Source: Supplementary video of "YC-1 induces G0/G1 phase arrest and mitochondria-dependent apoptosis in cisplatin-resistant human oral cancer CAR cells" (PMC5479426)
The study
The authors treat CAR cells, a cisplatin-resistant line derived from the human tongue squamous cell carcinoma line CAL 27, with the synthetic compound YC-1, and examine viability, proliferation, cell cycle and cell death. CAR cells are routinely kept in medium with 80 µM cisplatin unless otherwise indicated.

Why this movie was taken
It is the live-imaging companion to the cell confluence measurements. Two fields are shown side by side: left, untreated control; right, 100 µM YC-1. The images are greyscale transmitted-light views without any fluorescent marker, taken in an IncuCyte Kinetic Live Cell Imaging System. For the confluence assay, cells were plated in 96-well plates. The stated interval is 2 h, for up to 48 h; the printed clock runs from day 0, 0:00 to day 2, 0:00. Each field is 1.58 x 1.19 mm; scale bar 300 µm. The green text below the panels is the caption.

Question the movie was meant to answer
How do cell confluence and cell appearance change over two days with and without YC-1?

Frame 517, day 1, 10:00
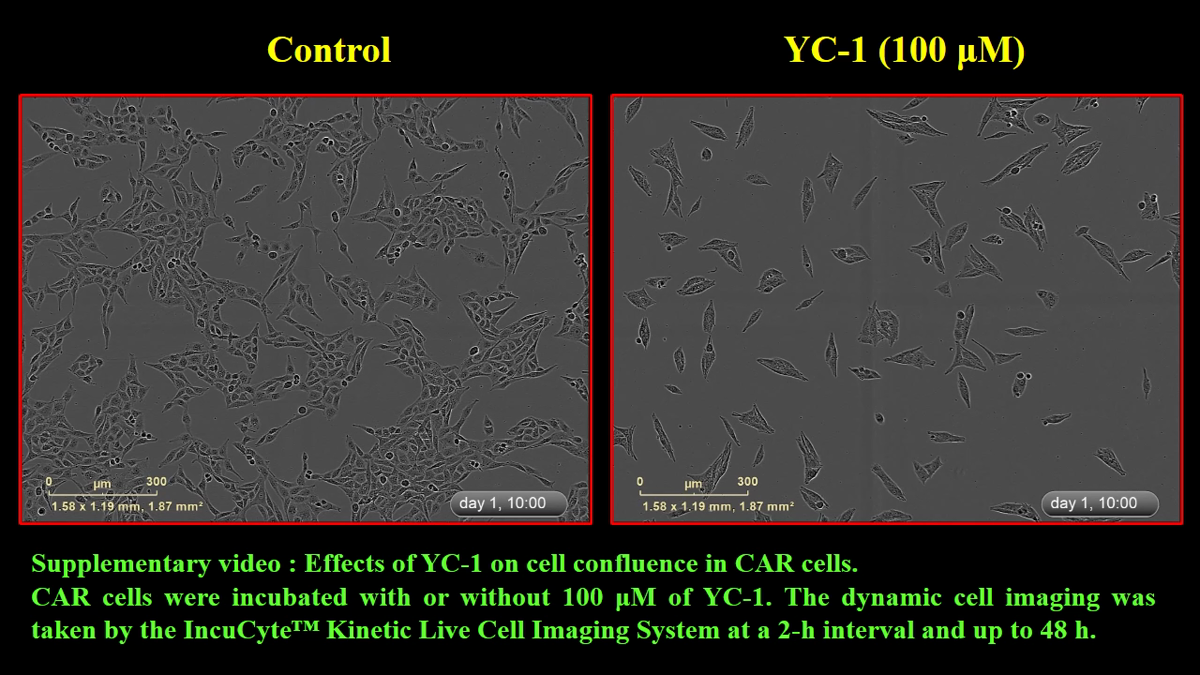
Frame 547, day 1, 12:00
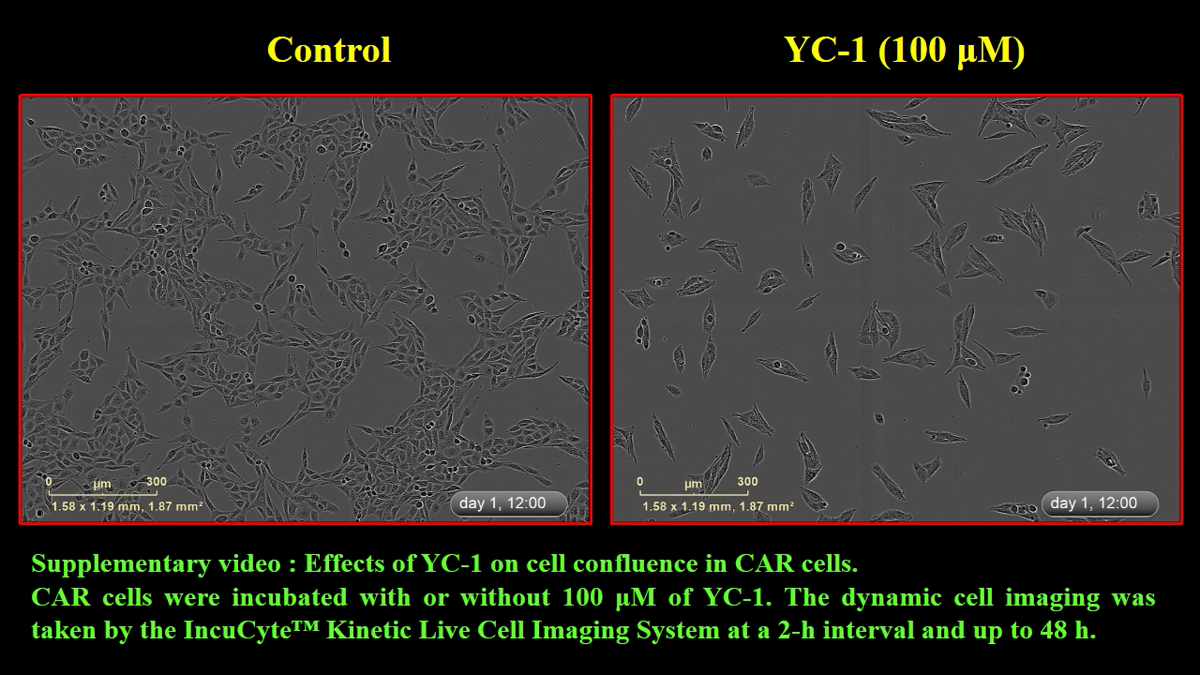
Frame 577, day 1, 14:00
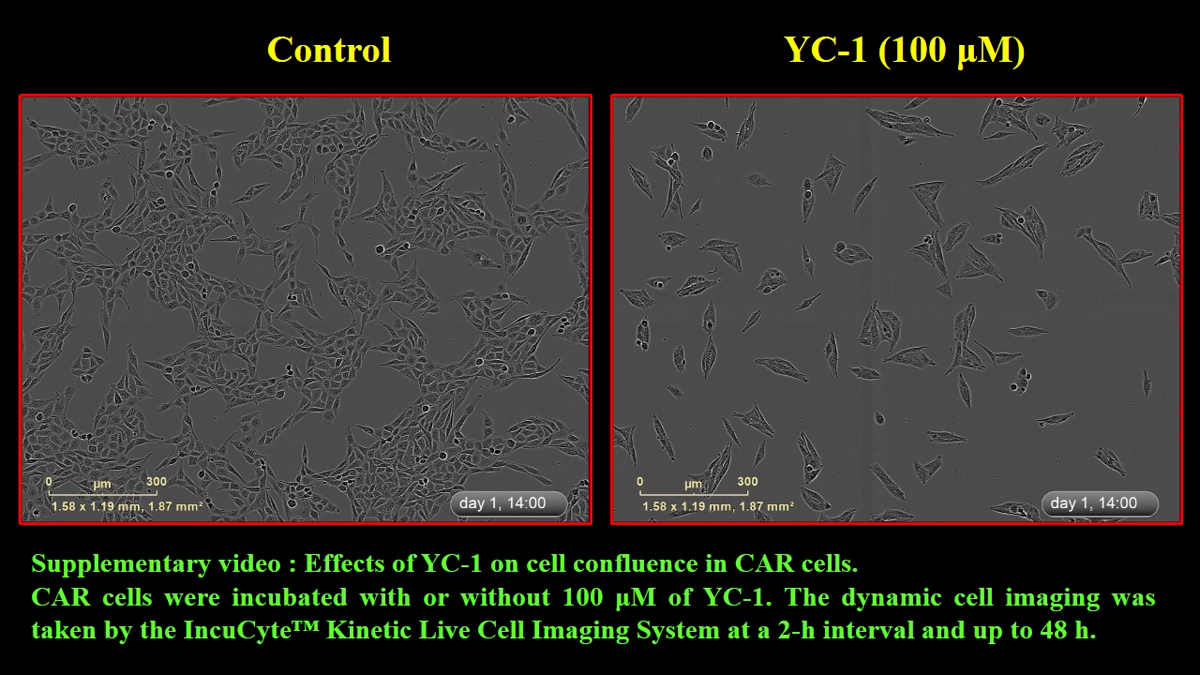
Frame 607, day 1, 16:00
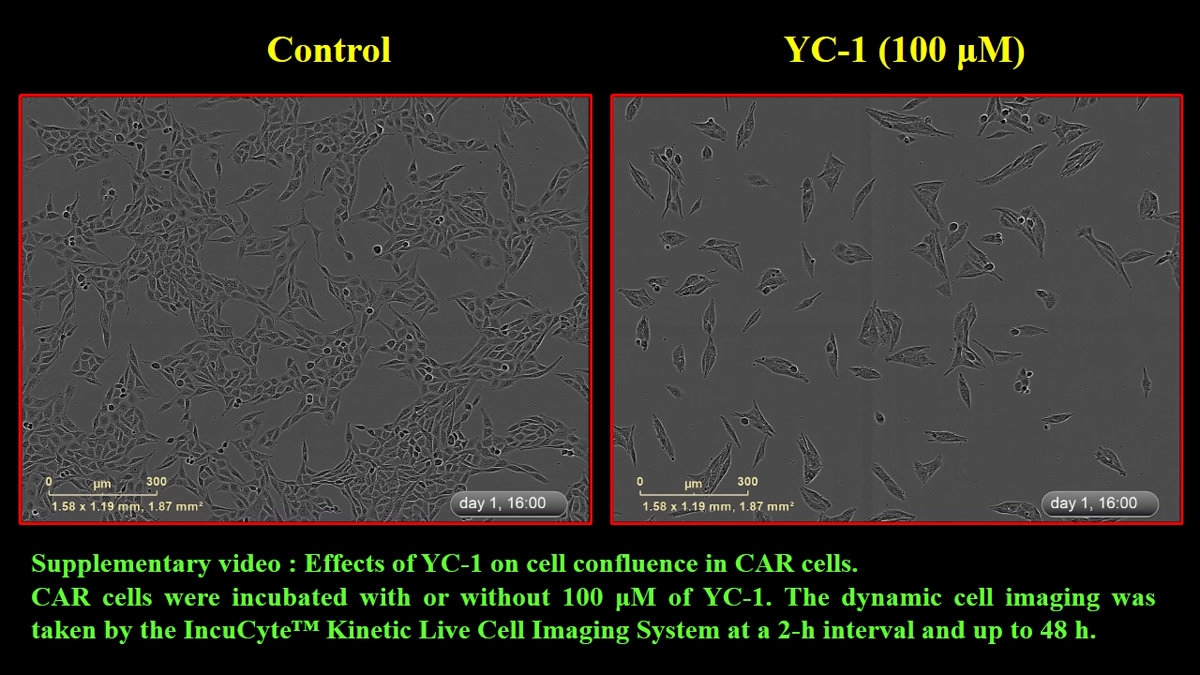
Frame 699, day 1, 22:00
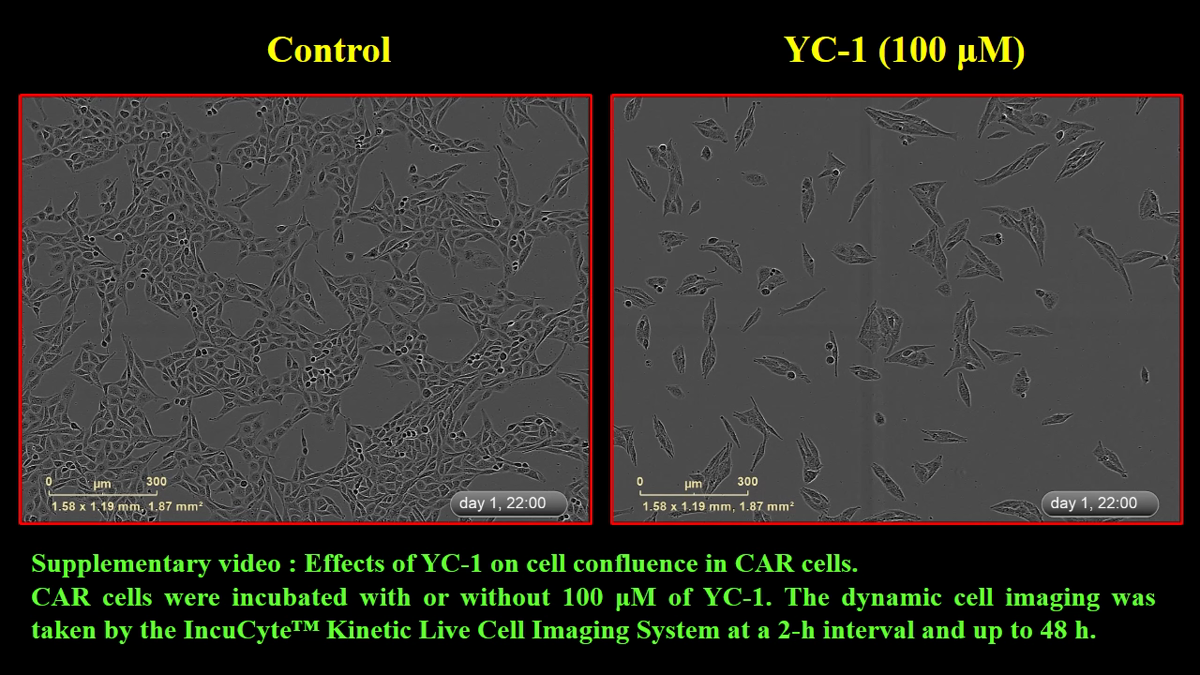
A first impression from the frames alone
A whole treated group rounds together into about five unequal spheres, then becomes one flat body again. Seen: spheres appear at the group's upper end at day 1, 10:00. About five spheres over a faint flat remnant are present at 12:00, two bright spheres remain at 14:00, and the group is a broad flat body by 20:00. Apoptotic fragments do not normally respread, so most of the group probably survived. Random mitoses would rarely round nearly every member of a group at once. Inference: the cells may be cycle-aligned since plating, mechanically coupled so that one cell's retraction pulls off its neighbours, or recovering from early apoptosis (anastasis). A multinucleate cell transiently lobing is also possible. The 2 h interval cannot separate these.

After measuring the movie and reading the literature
Three neighbouring drug-treated cancer cells round, then flatten
In one small island of drug-treated oral cancer cells, about three cells rounded up within a few hours of each other and flattened again, most simply because each tried to divide at a similar time; the other two of the five spheres were small round bodies present before and after.

What is missing comes first. There is no DNA, caspase or membrane marker, sampling is every 2 h, and none of the three rounded cells (0 of 3) gave a resolved daughter pair. Mitosis is therefore inferred. The case is one island in one field.

What is seen: in 100 uM YC-1 an island is flat at 32 h, shows five spheres over a faint footprint at 36 h and is a broad flat body by 44 h. The images are distinct at each step, so this is no splice.

Two details change the reader's account. Two of the five spheres are small bodies (about 17 and 14 um) already there by 28 h and still attached at 48 h. The other three (20, 25 and 22 um) are staggered: top at 34-36 h, middle at 36 h only, left at 36-38 h with slow flattening to 44 h. Two of these three form close to nuclei visible at 34 h. Island area is similar before and after.

Is it unusual? I looked through 53 other automatic detections in the treated field. At least 13 are flat-round-flat with no doublet, like these; about 6 show doublets, as expected of division; about 9 are spurious or unclear. So rounding and respreading is common here, but for most examples, as for this island, division itself is not shown. Large roundings are more frequent at 34-42 h (8-10 per sample) than at 24-32 h (2-5). Neighbours rounded in the same sample 6 times against 4.2 expected, p=0.24; without the island 4 against 3.4, p=0.44. The test is weak, and one other island also has several elements rounding at 36 h, so coupling is not excluded, only unsupported.

I read this as near-coincident mitotic rounding, about 0.70. That most of the island survived is supported; that the coincidence needs a special cause is not. Adhesion loss (0.12) is the main rival, since interphase rounding looks alike. Anastasis (0.07) lacks blebs or fragments, and the published case follows washout, though the paper does find caspase activation. Failed cytokinesis remains open.

The paper's text does not mention it. Fig 2 prints the 36 h field without resolving it. Rising confluence and a residual G2/M fraction are compatible with some division. Known biology, single event, low interest.

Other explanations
1. Loss of adhesion or mechanical pull between neighbours, about 0.12. For: contiguous, within 2-4 h; interphase rounding looks much like mitotic rounding; no daughters resolved. Against: same-sample neighbour pairs 6 observed vs 4.2 expected, p=0.24, and 4 vs 3.4, p=0.44 without the target (low power); other islands mostly have one round cell beside flat neighbours. A second island near the left edge also shows several elements rounding at 36 h (row 5), which is a point for it.
2. Anastasis or reversible early apoptosis, about 0.07. For: caspase-3 activity and about 40% TUNEL-positive cells at 48 h, reduced Bcl-2 and membrane potential. Against: no visible blebs or fragments from the three large spheres, little net area loss, drug not known to be removed; the published case follows inducer washout.
3. Mitotic slippage or failed cytokinesis: sub-case of the best explanation, about 0.15. For: 0 of 3 daughter pairs seen, mottled single-looking body afterwards. Against: cell borders unresolved; the cap and lobes at 38-42 h could be daughters.
4. One multinucleate cell lobing, about 0.06. Against: spheres come and go separately; island began as a clump of separate cells.
5. Cell-in-cell movement of the small bodies, about 0.03; would not explain the three large spheres.
6. Artefact or replacement by incoming cells, about 0.02: distinct images, no arriving cells seen.

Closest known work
Nearest opened: PMC10165398 (passages): cells round and respread when dividing, and interphase HeLa cells round similarly after adhesion loss, leaving retraction fibres. Same shape change; differs in cell type, enzyme detachment and markers. Nothing clearly new is left here beyond one example in YC-1-treated CAR cells, of unproven cause. PMC6303304 (passages): sister cycle durations correlated, r=0.85 vs 0.25 random, mean difference 2.3 h, in leukaemia cells; here kinship is unknown as the island was plated as a clump. PMC5310529 (passages): recovery from apoptosis after inducer washout. PMC5505699 (passages): mitotic rounding and cell-in-cell entry; bears only on the small bodies. PMC5479426 (source, opened): does not describe it. One search for YC-1 with cytokinesis failure returned no YC-1 paper.

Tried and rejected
Template matching and two ring detectors missed most or all of the three large spheres at 36 h, so their counts were not used. A check gave no output. The a check detector finds all three at 36 h plus the 34 and 38 h spheres; it has false positives and repeats. Area at 36 h rejected. Nuclear counts before and after not possible. Synchrony beyond chance tested, not supported. Outcome scoring of a check was by one unblinded reader.

